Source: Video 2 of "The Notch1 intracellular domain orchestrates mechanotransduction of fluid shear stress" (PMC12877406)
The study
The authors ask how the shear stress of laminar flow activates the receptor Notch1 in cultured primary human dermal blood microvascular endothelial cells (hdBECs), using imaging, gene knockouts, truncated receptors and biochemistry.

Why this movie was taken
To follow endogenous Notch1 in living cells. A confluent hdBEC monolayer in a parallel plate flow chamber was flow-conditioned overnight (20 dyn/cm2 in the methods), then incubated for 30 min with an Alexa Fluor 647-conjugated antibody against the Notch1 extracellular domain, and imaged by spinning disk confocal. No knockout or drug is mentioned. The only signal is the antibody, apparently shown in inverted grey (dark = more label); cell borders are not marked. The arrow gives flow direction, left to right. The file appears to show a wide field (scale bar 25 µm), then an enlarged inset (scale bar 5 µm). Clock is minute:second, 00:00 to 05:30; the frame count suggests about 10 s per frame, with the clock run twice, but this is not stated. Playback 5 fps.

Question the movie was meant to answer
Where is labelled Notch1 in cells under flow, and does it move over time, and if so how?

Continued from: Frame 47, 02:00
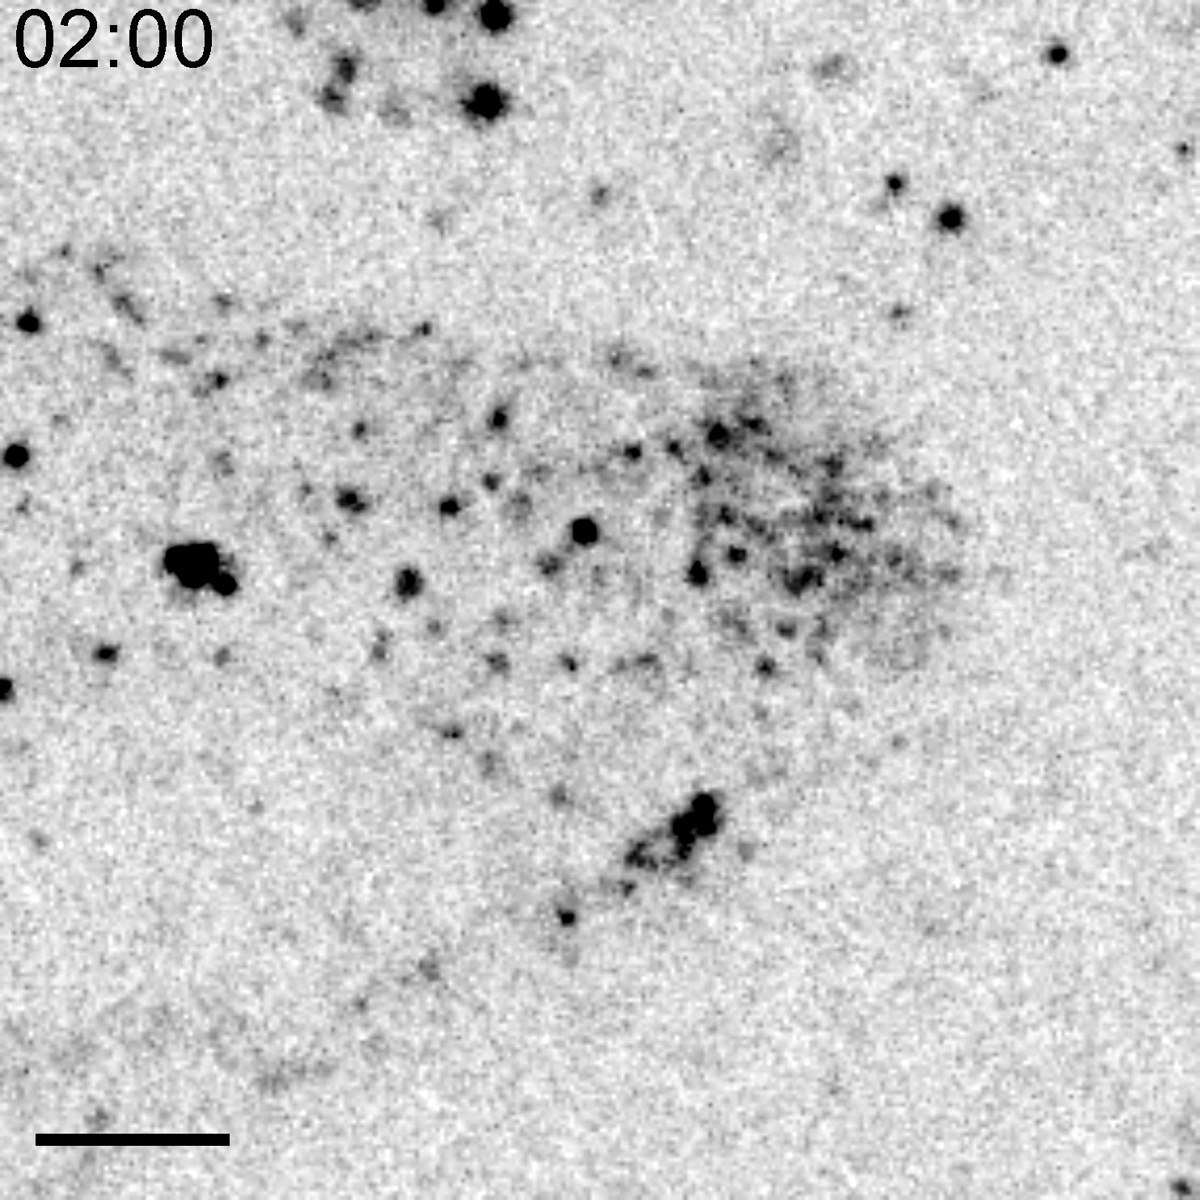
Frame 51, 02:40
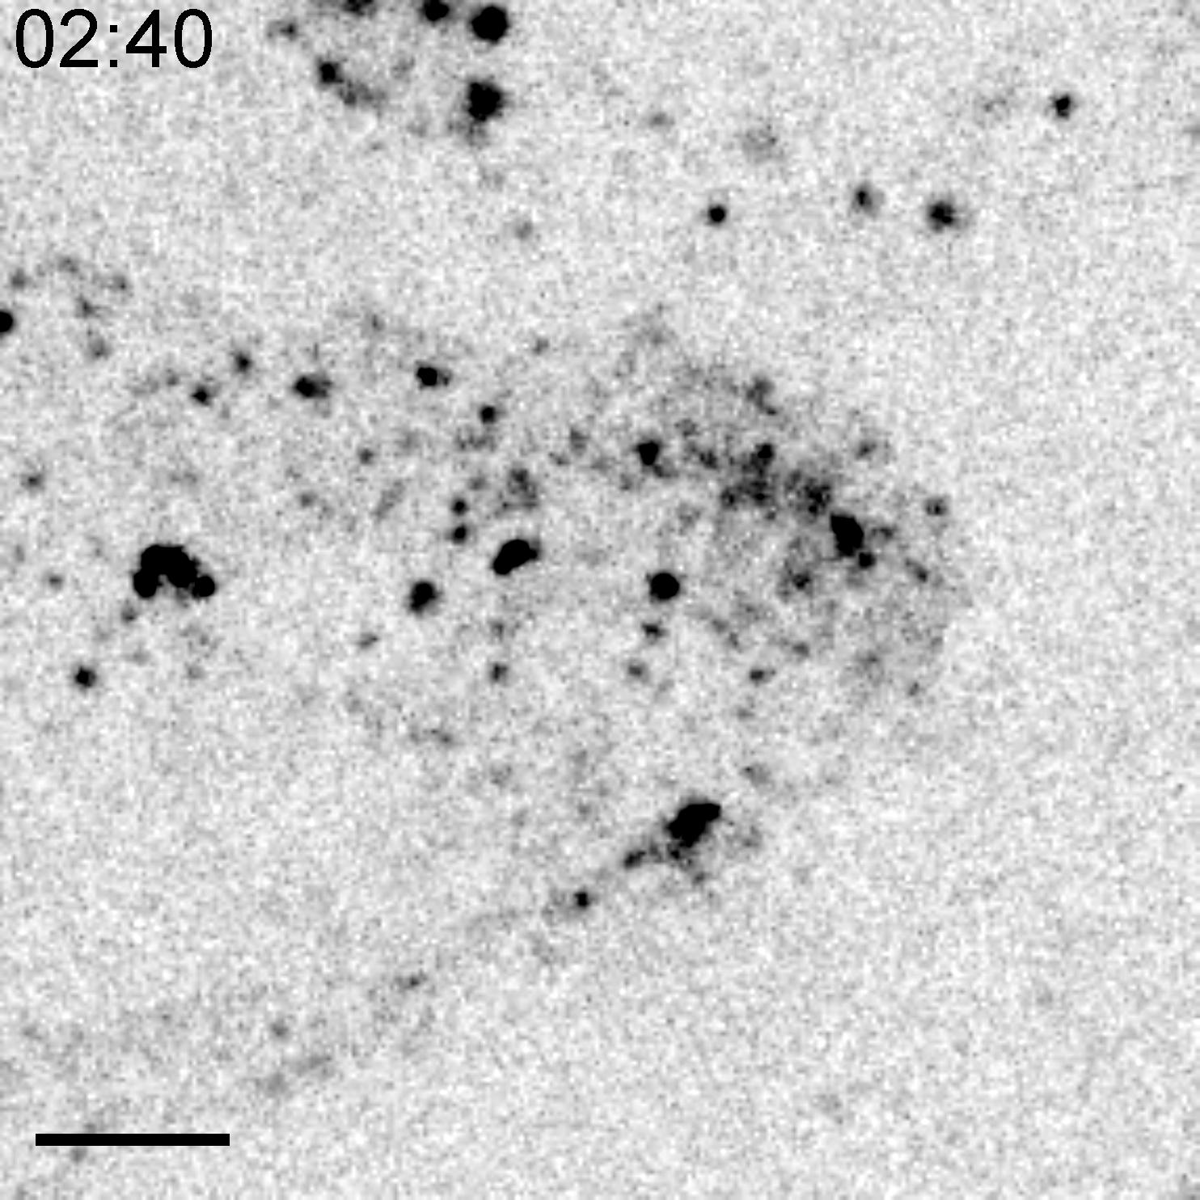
The cell end draws Notch1 puncta inward and joins some together, while its front and flank patch stay put, so stage drift explains little of this motion. The central punctum moves about 1.7 µm upstream in 40 s, closes on a slower companion and forms one elongated body. Nearer the tip, two smaller puncta converge into a single brighter spot, which also ends about 1 µm upstream. Both pairs probably are endosomes docking or fusing, or surface clusters coalescing on retrograde actin; the upstream mass's earlier reopening warns against calling it fusion. A punctum just upstream instead shifts about 0.4 µm downstream, so the traffic is not uniform.

Within the tip, fine label lines up in an arc parallel to the rim, then breaks up, perhaps a membrane ruffle or actin arc. A loose patch close to the front tightens into an intense spot. This could be receptor clustering, possibly before uptake, or an endosome entering focus. The tip still holds its Notch1 pool.

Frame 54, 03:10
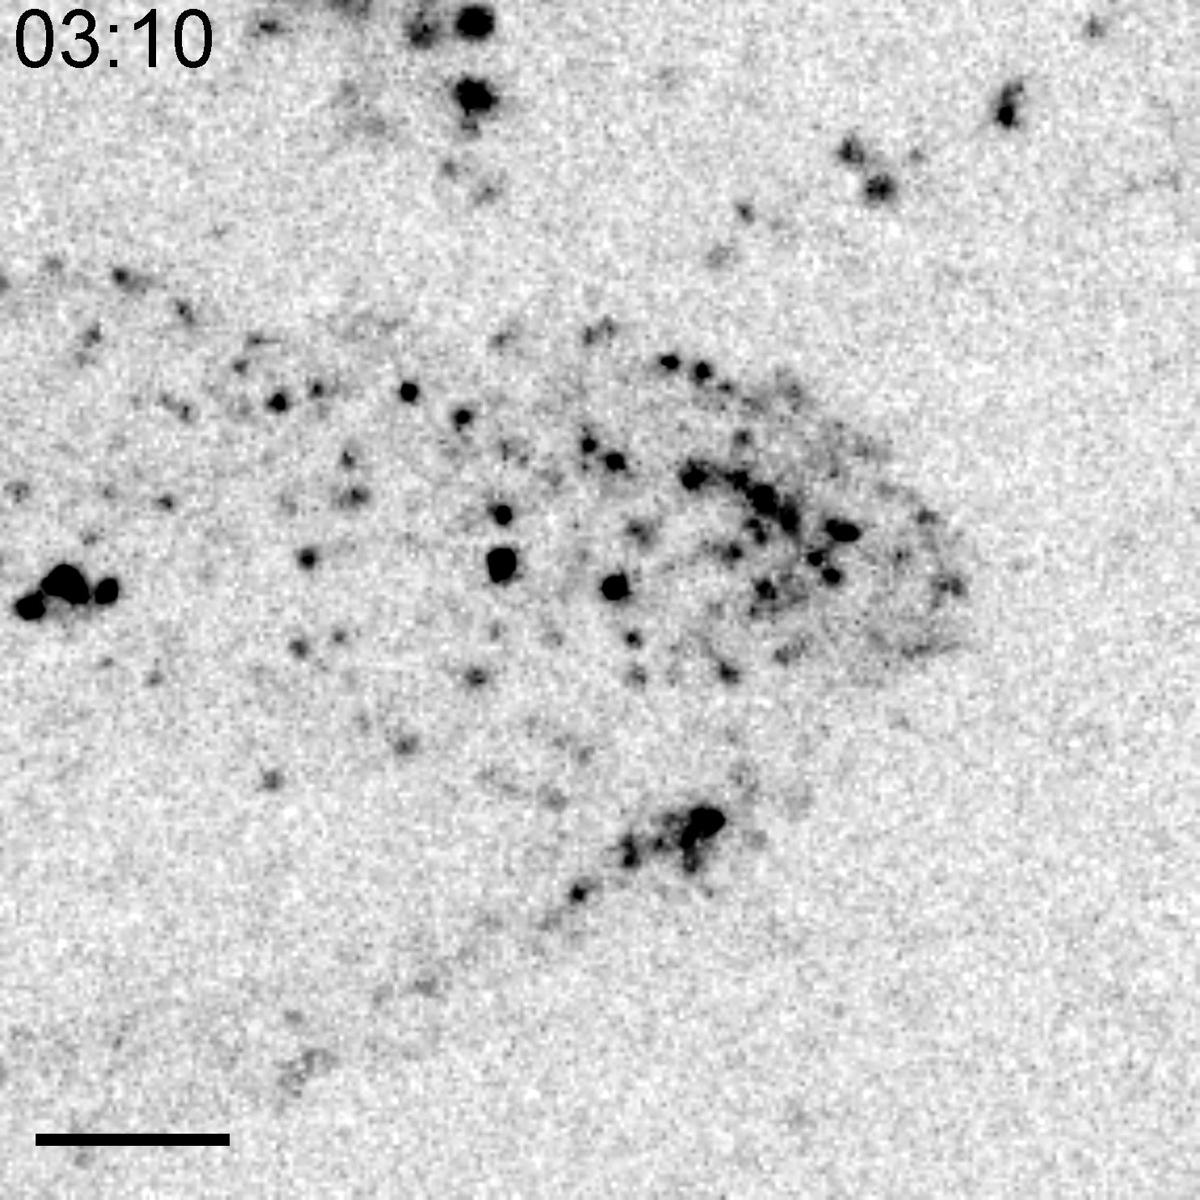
The cell end carries more Notch1 inward, with two kinds of motion again separate. A punctum upstream of the central body apparently jumps about 3.7 µm against the flow in 10 s, stretches, then disappears, probably joining the upstream mass. That mass itself moves about 2.7 µm upstream, while the flank patch and front barely move, so stage drift or retraction does not explain this. Both probably are endosomes on microtubules. By contrast, the punctum nearer the tip creeps about 1.3 µm upstream in even steps, and the fine label throughout the tip shifts the same way by about 0.9 µm in 30 s beneath a nearly still front. Steady movement of the whole pool at nearly 2 µm/min would suit retrograde actin flow.

The central body briefly separates into two spots and closes again, so its earlier joining was probably docking rather than fusion.

In the tip, the intense spot becomes part of an oblique streak lasting 10-20 s, then beads. Nearby puncta stay sharp, so I was too quick to favour focus for such streaks; receptor may line up along an actin bundle or membrane fold. The tip pool persists.

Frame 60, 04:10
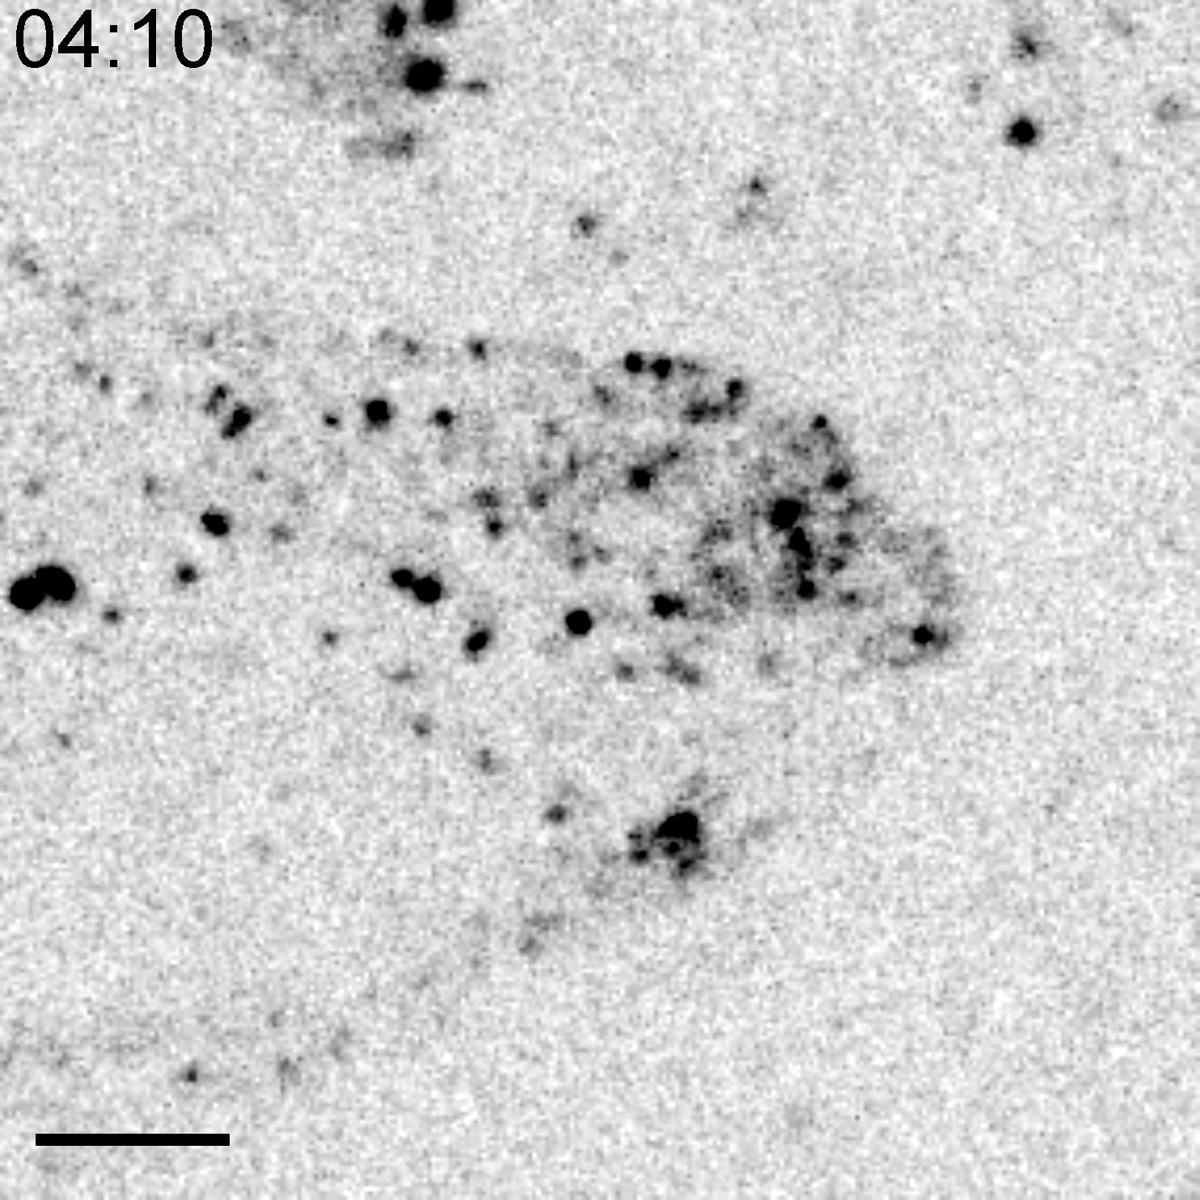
The cell end continues to shift Notch1 inward, but more slowly, and part of this is shared movement. The punctum nearer the tip moves about 1 µm upstream over the minute, as does the tip's fine label as a whole, while the flank patch moves about 0.5 µm and puncta in the cell above about 1.3 µm, so roughly half of this creep may be cell movement. The rest still suits slow retrograde actin flow. The central body moves about 2 µm in bouts with pauses, more than the patch, and ends as two adjacent spots. That again fits docked endosomes that pause on their tracks. The upstream mass, after its earlier run, nearly stalls.

Within the tip, the oblique streak has broken up, leaving a short column of puncta across the flow axis. Other puncta trace the upper rim. From 03:40 a bright punctum persists at the front's lower corner; it could be a new receptor cluster or an existing one coming into focus. The front stays within about 0.5 µm, so the pool reorganises and drifts without visibly depleting.

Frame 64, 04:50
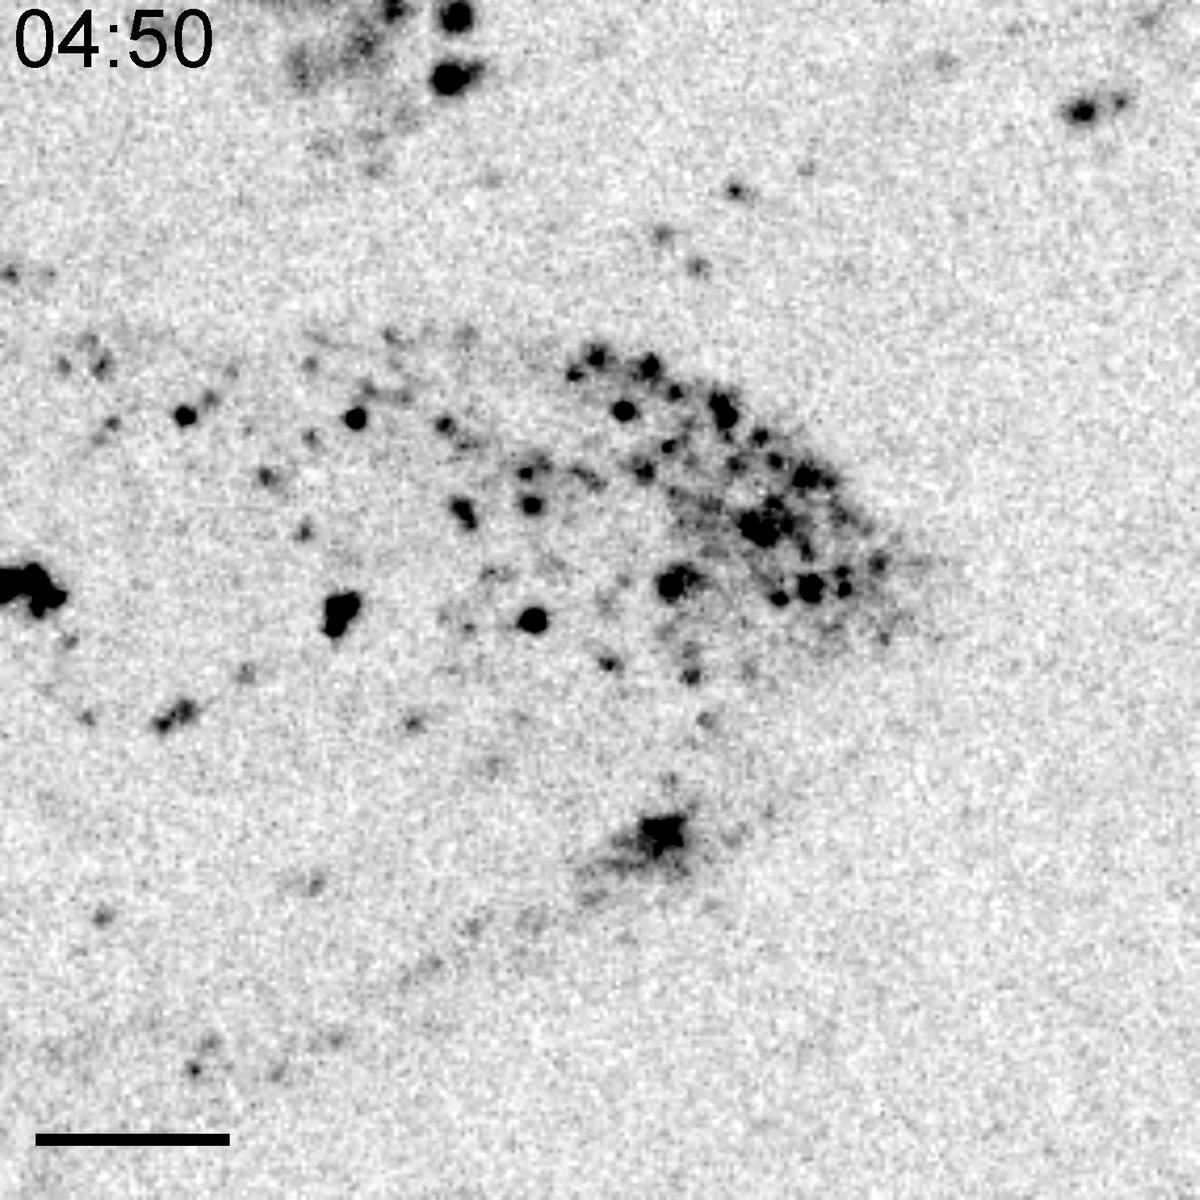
The cell end keeps carrying Notch1 inward while the pool at its tip reorganises and its lower corner pulls back slightly. The central body moves about 2 µm upstream, first as one compact spot, then as two, then closed again; this repeated parting supports docked endosomes. A punctum farther upstream apparently covers about 3.6 µm in 20 s and leaves the enlarged area; in the wide view a matching punctum lies another 3.5 µm upstream by 04:40, so it was probably on a microtubule-driven run. The punctum nearer the tip moves about 1.2 µm, mostly in one step around 04:30, so its motion looks more like intermittent endosome transport than steady actin flow.

The flank patch slips only about 0.4 µm upstream, and puncta in the cell above move about 0.6 µm downstream, so shared stage drift cannot explain this traffic. The tip's fine label moves about 0.9 µm upstream, so the pool itself continues its slower drift.

In the tip, distinct puncta now line the oblique rim, suggesting receptor clusters near the membrane, though sharper focus may help reveal them. The bright corner punctum shifts inward about 1 µm, then can no longer be identified. The pool still persists.

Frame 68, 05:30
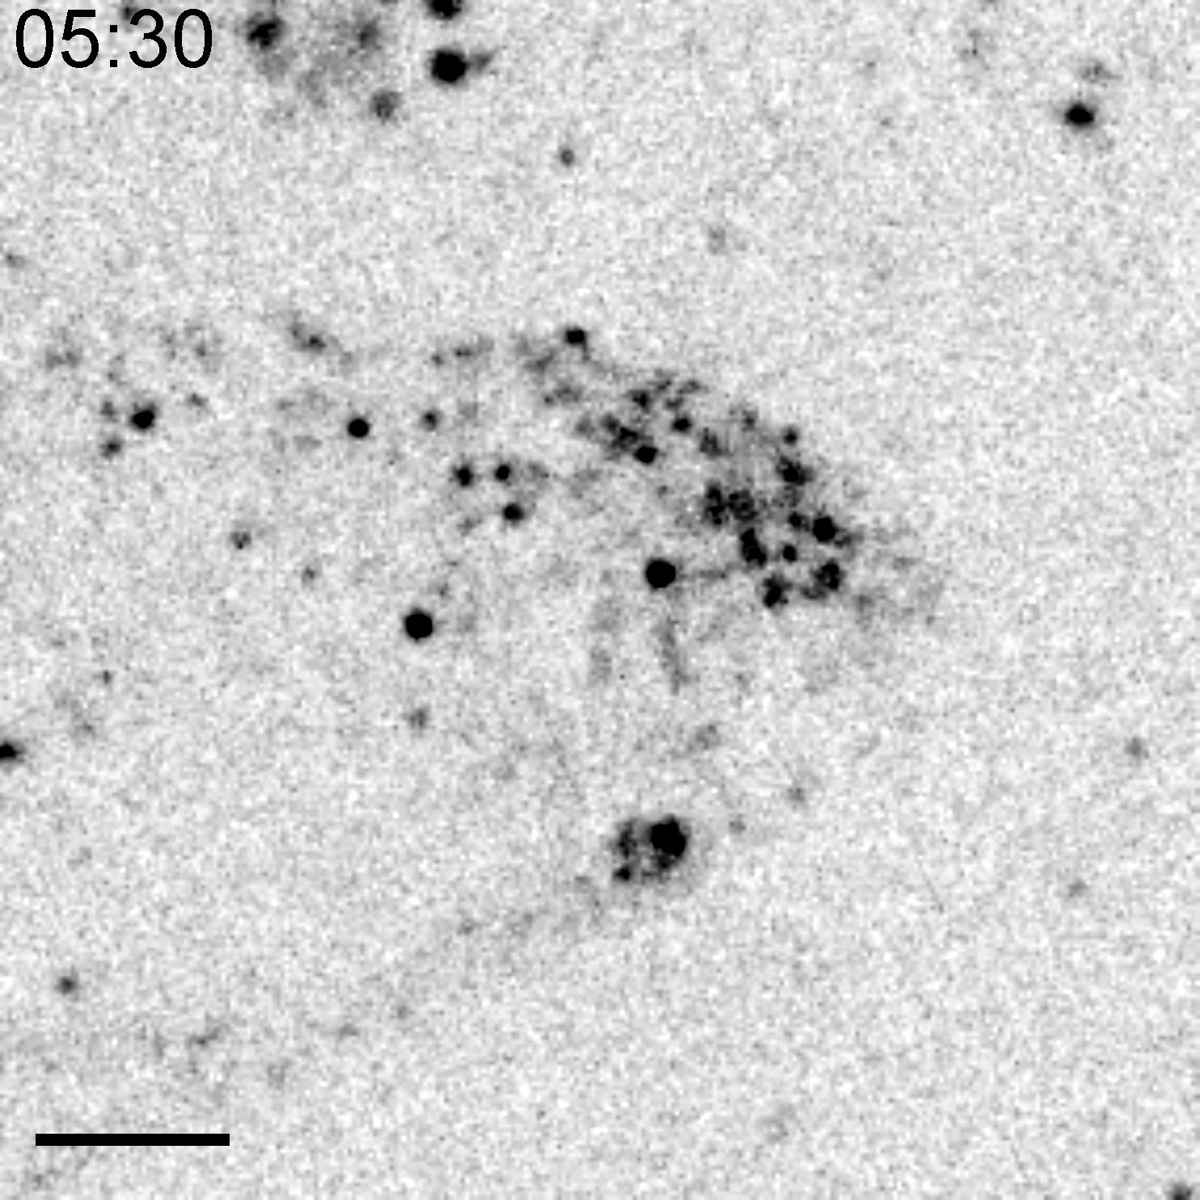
The cell end sends its largest Notch1 structures rapidly inward while its receptor-rich tip stays in place. The central body parts into a large and a small spot that travel upstream together, about 3 µm and then 5 µm in successive 10 s steps. The last step, about 0.5 µm/s, fits microtubule motors hauling tethered endosomes; in other endothelium under strong shear the microtubule organising centre lies on the upstream side (PMC3798183), which would make this an inward run. By 05:20 it has left the enlarged area, but the wide view shows it slowing to about 2 µm, then 1 µm per step beside the upstream mass, still more than 10 µm from the perinuclear cluster. The mass also leaves the enlarged area.

The punctum nearer the tip jumps about 2 µm, pauses, then creeps another 1 µm, again stop-and-go transport. Neighbouring puncta differ: one near the upper flank moves about 1 µm upstream while another barely shifts. The front and flank patch are nearly stationary, excluding stage drift or retraction as the main cause.

Tip puncta regroup and the neat rim line breaks up, but the pool shows no clear loss. The cell therefore probably replenishes Notch1 downstream while some moves inward; origin at the tip surface and signalling remain untested.

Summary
Notch1 is a surface receptor activated by pulling on its extracellular domain; this antibody reports where that domain is, not whether it signals. After overnight flow, the endothelial cells hold fine puncta, probably surface clusters, in crescents at what look like their downstream ends, and coarse puncta, probably endosomes or lysosomes, beside presumed nuclei. This layout persists through the wide view (00:00-05:30), while cells on the downstream side drift upstream by 1-3 µm.

The enlarged tip replays the same minutes and shows two kinds of inward motion. The tip's fine label as a whole drifts upstream at about 1 µm/min, roughly twice as fast as the dense patch on its flank, beneath a front that itself slips only about 1.5 µm; this suits coupling to retrograde actin flow. Larger puncta behind it also make runs of up to 0.5 µm/s (01:30, 02:00, 02:50, 05:00-05:10), as endosomes on microtubules would. Puncta gather, part and rejoin (01:50-04:50), more like docking than fusion. One punctum near the cell also jumped downstream. Total tip label does not fall, but it condenses toward the rim while the area behind it thins.

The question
Labelled Notch1 is concentrated at the downstream ends of many cells and in coarse perinuclear puncta (wide view, 00:00 and 05:30). It moves, mainly against the flow: slowly as a field within the tip (clearest at 02:40-03:10) and stop-and-go in larger puncta behind it. One such punctum can be followed for about 16 µm in 3 min, from behind the tip to a group beside the perinuclear cluster (00:00-03:00).

The movie answers the question well for location and direction. Fast runs still rely on matching puncta across 10 s gaps. Without border or endosome markers, cell end, surface and vesicle are inferred. No punctum was traced from surface uptake at the tip. This movie has no static control, but in the paper's Video 1 Notch1-GFP, spread over the cell before flow, collects at the downstream edge within about 4 min of flow starting, and aortic endothelium also shows downstream Notch1 that repolarises when flow reverses (PMC5696341). Whether the inward movement needs flow is untested, and the antibody may promote uptake.

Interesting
1. The tip keeps its Notch1 while its fine label and larger puncta move inward. Simple tethering is therefore unlikely; new receptor is probably delivered, or surface receptor is swept back to the front by flow. Drift and persistence are fairly certain, the supply is not. Photobleaching or photoconverting tagged Notch1 at the tip, with and without dynamin or actin inhibition, would separate these.

2. The inset pool tightens: label density rises by about 60% in the middle of the front region and falls by about a third behind it, with the tip's total unchanged. Several wide-view crescents also look narrower at 05:30. Receptors could be condensing, perhaps through antibody crosslinking or actin flow, or the membrane folding. Confidence is moderate for the inset and low elsewhere because focus varies. Monovalent Fab or tagged Notch1, imaged in z-stacks with a membrane marker, would test this.

3. A dense patch on the tip's lower flank persists throughout and looks ring-like at 05:30. It could be a cell-cell contact, an adhesion or a cluster of endosomes. Persistence is clear, identity a guess. Co-imaging VE-cadherin, paxillin, Notch ligands and early endosome markers would distinguish these.

